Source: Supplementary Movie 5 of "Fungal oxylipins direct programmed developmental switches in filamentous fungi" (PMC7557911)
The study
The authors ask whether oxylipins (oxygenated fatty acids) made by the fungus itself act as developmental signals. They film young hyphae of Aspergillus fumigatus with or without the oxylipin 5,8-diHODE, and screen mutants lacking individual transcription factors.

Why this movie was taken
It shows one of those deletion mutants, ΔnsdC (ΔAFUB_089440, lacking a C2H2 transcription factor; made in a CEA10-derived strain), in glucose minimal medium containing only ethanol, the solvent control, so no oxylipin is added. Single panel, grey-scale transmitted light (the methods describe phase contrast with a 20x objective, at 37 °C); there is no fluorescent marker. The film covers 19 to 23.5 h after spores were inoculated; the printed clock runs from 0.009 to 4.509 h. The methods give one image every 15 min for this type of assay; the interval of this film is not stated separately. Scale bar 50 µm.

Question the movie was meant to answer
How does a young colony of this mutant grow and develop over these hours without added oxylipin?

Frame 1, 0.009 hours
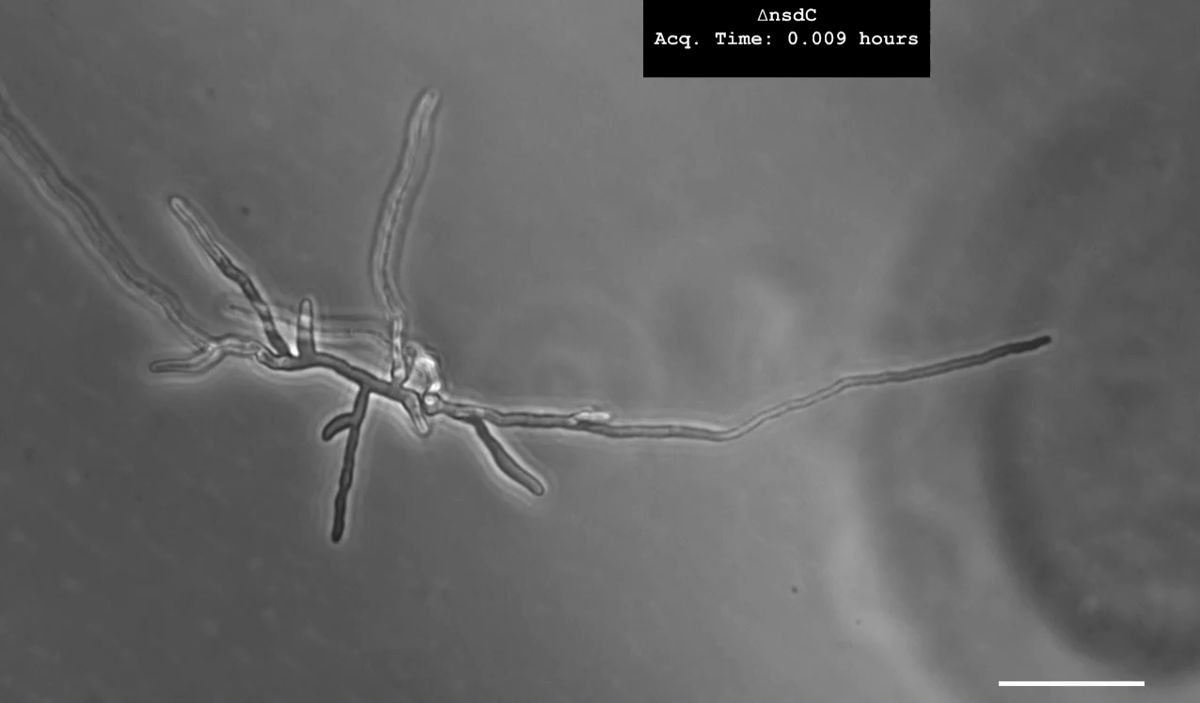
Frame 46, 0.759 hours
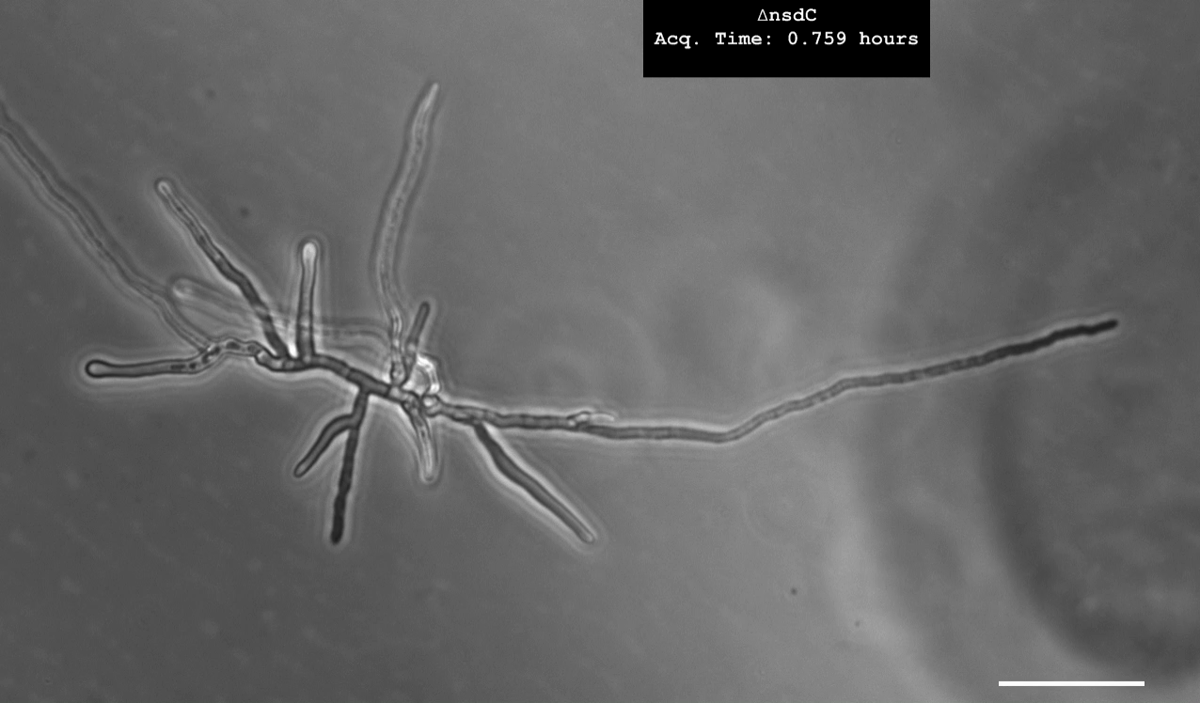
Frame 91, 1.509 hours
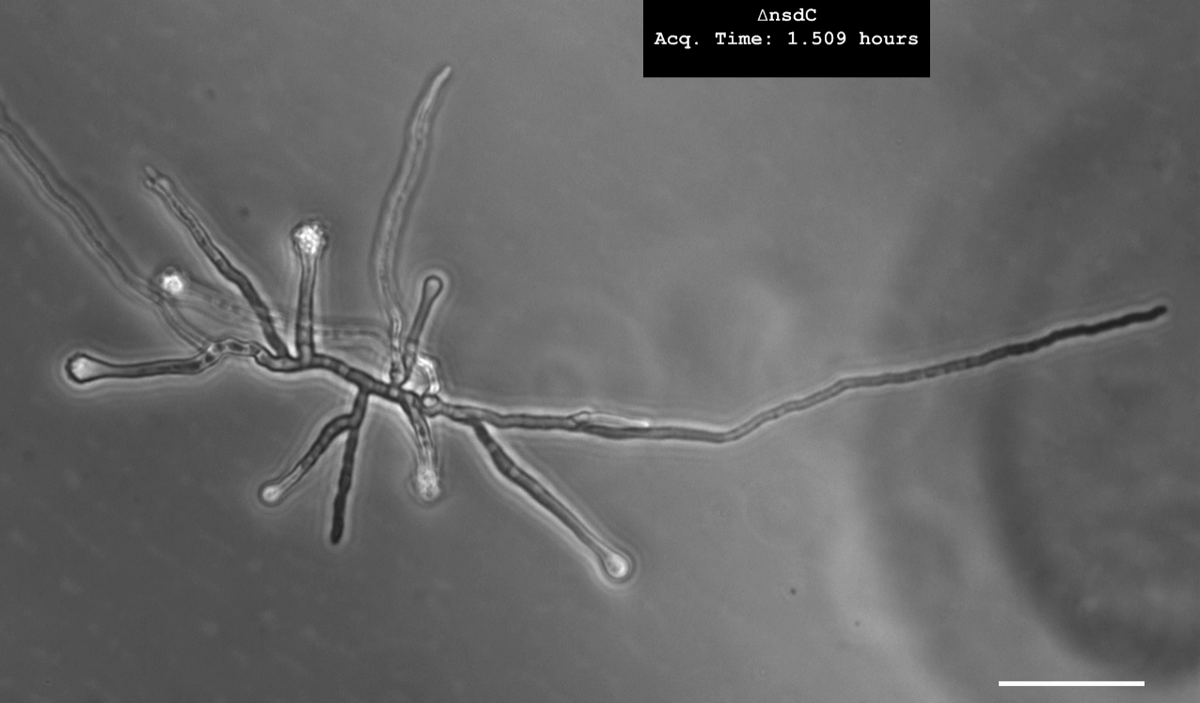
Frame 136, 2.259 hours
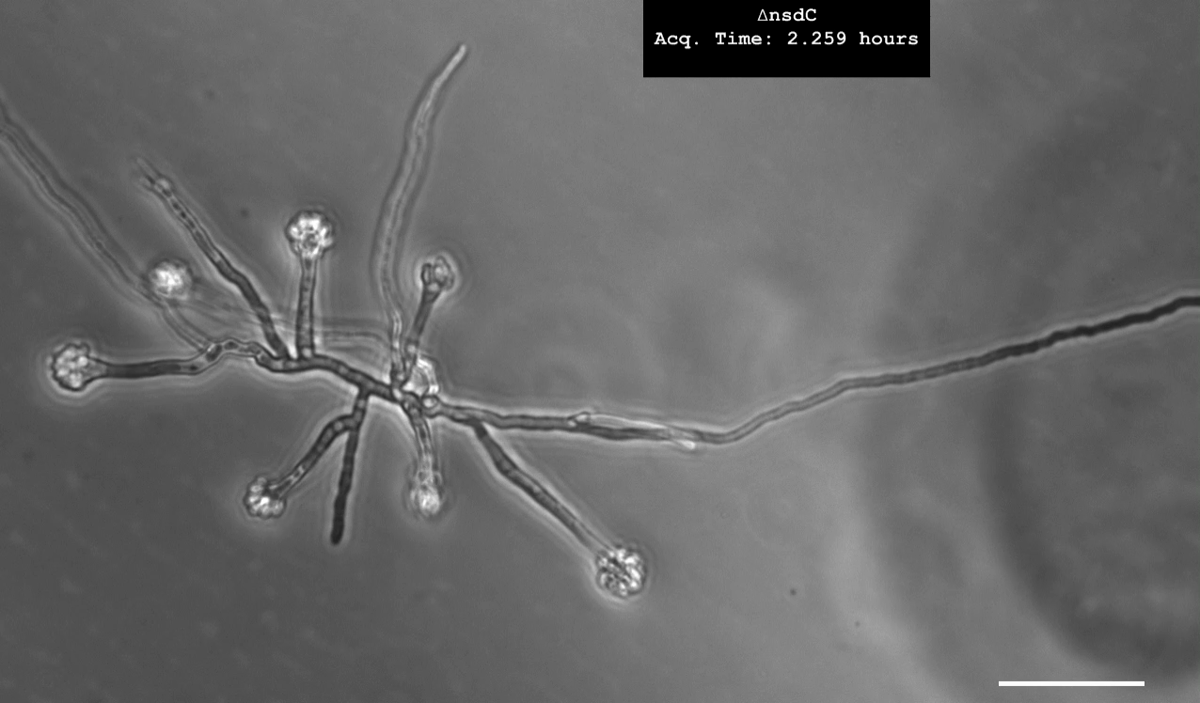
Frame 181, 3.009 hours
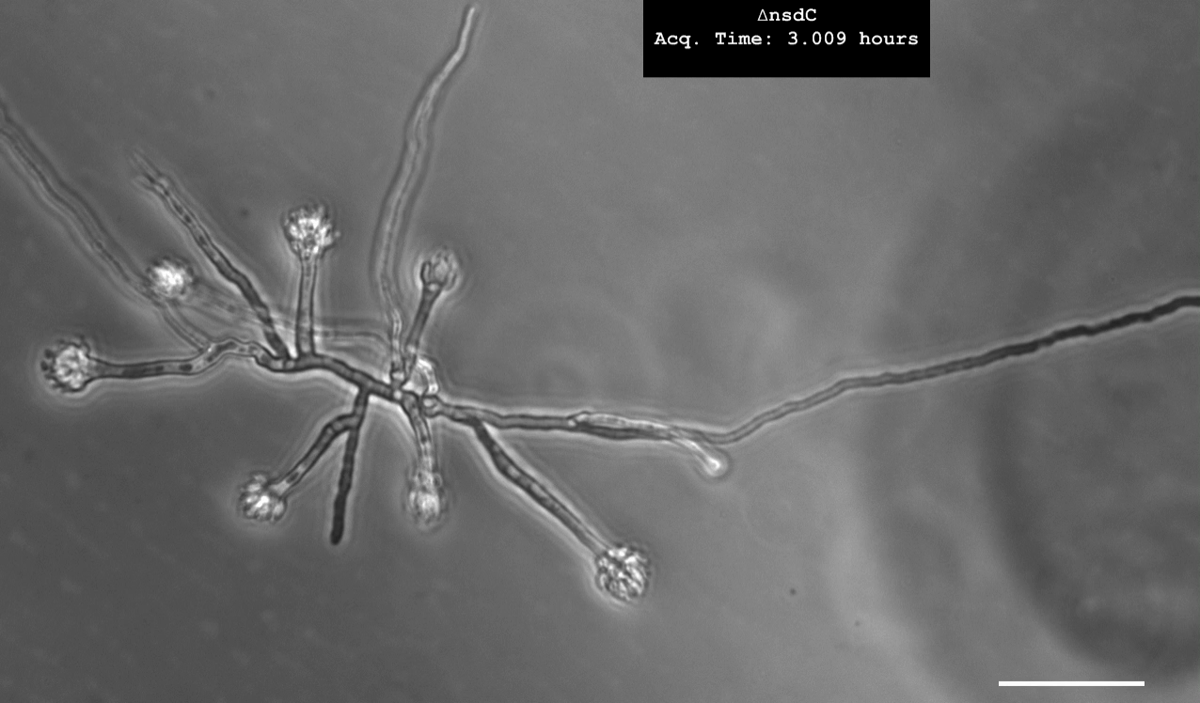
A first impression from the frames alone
Nearly synchronous conversion of unequal laterals into conidiophores in submerged medium without added oxylipin. Seen: seven laterals of very different length and position develop swollen ends between about 0.5 and 1.5 h, and most carry lobes by 2.26 h, while the leader and the long upper and upper-left hyphae stay tubular. Established: Aspergillus conidiation is usually repressed in submerged culture, and other work (cited in the notes) reports liquid conidiation and raised brlA in A. fumigatus lacking nsdC. Inference: branches of such different sizes switching together suggests a shared trigger, such as compartment age, a colony-wide metabolite or a diffusible signal, rather than a length threshold in each branch. That the trigger could be the fungus's own oxylipin is speculation. This is one colony and has no age-matched parent.

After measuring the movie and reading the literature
Mutant mould's side branches become spore heads together
In one filmed colony of this mould mutant, eight of nine side branches that formed spore-bearing structures did so within about an hour and the ninth two hours later; the authors reported the early spore heads from this film, and what sets the shared timing cannot be told from one colony.

What cannot be settled comes first. There is one ΔnsdC colony, no age-matched parent and no reporter, so the cause of the timing is untested, and my first reading of it failed a check.

Seen: laterals stop elongating, swell and become covered in phialide-like lobes. The file holds 19 images, 15 minutes apart. All seven named laterals convert. Two more do as well: upper-left, which makes two long projections, and a lateral creeping along the leader. Eight of nine show lobes or projections at 1.51-1.76 h; one waits until about 3.5-3.76 h. In six branches timed in focus, swelling spans 0.76-1.26 h and lobes follow after 0.50-0.75 h. Long apical hyphae stay tubular and a central stub stays inert.

Is a shared trigger needed? Five branches were not unequal: they began at 12-19 µm, emerged at nearly the same time (SD 0.08 h) and swelled at 33-41 µm. For these, a timer in each branch or a length threshold does as well as a shared clock. But lower-right swells at 70 µm, and upper-left was already 64 µm at the start, so at least about two hours older than the film, yet it converts with the rest. With these included, clock time clusters more tightly than branch age in 91% and 100% of error draws, the latter with an unreliable extrapolation. The late branch, older than its 3.75 h on film when it lobes, breaks both a branch timer and a single colony-wide pulse. It lies further out on the leader, which fits competence of older central compartments, but that is one branch and compartments were not measured. The inference is neither supported nor refuted; an oxylipin trigger has no evidence here.

The wild-type films show no heads in four of four, but end at 20 h, as the mutant begins, and are not its direct parent.

The central biology is in print. The source paper states, from this movie, that conidiophores develop rapidly in this mutant and that nsdC suppresses conidiation. PMC8545099 shows liquid conidiation in A. fumigatus ΔnsdC but not in parent or complement, with brlA 25-fold up. Figs 5 and 6 and Supplementary Figs 8 and 9 show this mutant's branching, septa and chitin, not its heads.

Left as new is a timing description from one colony. Scoring switch time against branch age, length and compartment position in many colonies would decide between the readings.

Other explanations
1. Timer from branch emergence, so synchrony merely reflects clustered branching. For: five of nine emerged within SD 0.08 h and swell at estimated ages 1.4-1.9 h. Against: lower-right 2.25 h; upper-left lobes at age at least about 3.5 h and the late branch at least 3.75 h, versus 2.05-2.43 h in the five; emergence does not predict swelling order (Spearman 0.32, n=5; -0.09, n=6). About 0.25: may explain the five, not all nine.
2. Colony-wide metabolite or diffusible cue. For: 8 of 9 convert together despite unequal age and length. Against: one branch is 2 h late; leader and long hyphae do not respond. Unequal tip competence could rescue it. About 0.25.
3. Length threshold. For: five of six swell at 33-41 µm. Against: 70, 72 and about 52 µm in three others. Not a single rule for all; about 0.1.
4. Own oxylipin as trigger. No measurement bears on it; under 0.05.
5. Artefact. Heads persist for hours with lobes in several focal planes; repeated frames only limit timing. Under 0.02.
6. Air contact or shallow chamber: liquid depth and oxygen were not measured and some tips leave focus. Possible contributor.
7. Parent does the same at this age: not excluded by these movies; unlikely given a check.
(2, 3 and B overlap; these are not exclusive probabilities.)

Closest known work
PMC7557911 (source; opened in passages): same movie, rapid conidiophore development, nsdC as suppressor. No synchrony or timing found.
PMC8545099 (opened in passages): nearest independent paper. A. fumigatus ΔnsdC makes conidiophores and conidia in liquid minimal medium; parent and complemented strains do not; brlA 25-fold higher at 24 h. Differs: endpoint imaging of 5-day shaken cultures, no live timing. Cites the same phenotype in A. nidulans ΔnsdC.
PMC4929475 (opened in passages): A. nidulans ΔnsdD ΔvosA forms conidiophores by 12 h in liquid; competence as removal of repression; A. fumigatus ΔnsdD also precocious. Different genes.
PMC4758643 (opened in passages): synchronous phialides within one vesicle in A. fumigatus; not between branches.
PMC3764054, PMC10253035: search openings only.
LEFT AS NEW: only the per-branch timing in one colony (8 of 9 clustered, one late, swelling-to-lobe lag 0.50-0.75 h).

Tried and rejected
My first conclusion, that clustered emergence suffices to explain the synchrony, was drawn from six branches and left out upper-left and late; including them it no longer holds, so I withdrew it. Automated width and tip tracking: failed on overlapping branches and leader. Emergence as predictor of swelling order: none. Extrapolated emergence of upper-left and late: unreliable (late ranges -1.6 to -6.2 h with fit length), so only lower bounds on age are used. Wild-type movies as age-matched controls: end too early. Searches for within-colony synchrony: no matching report among returned entries. A check failed for memory and was redone.

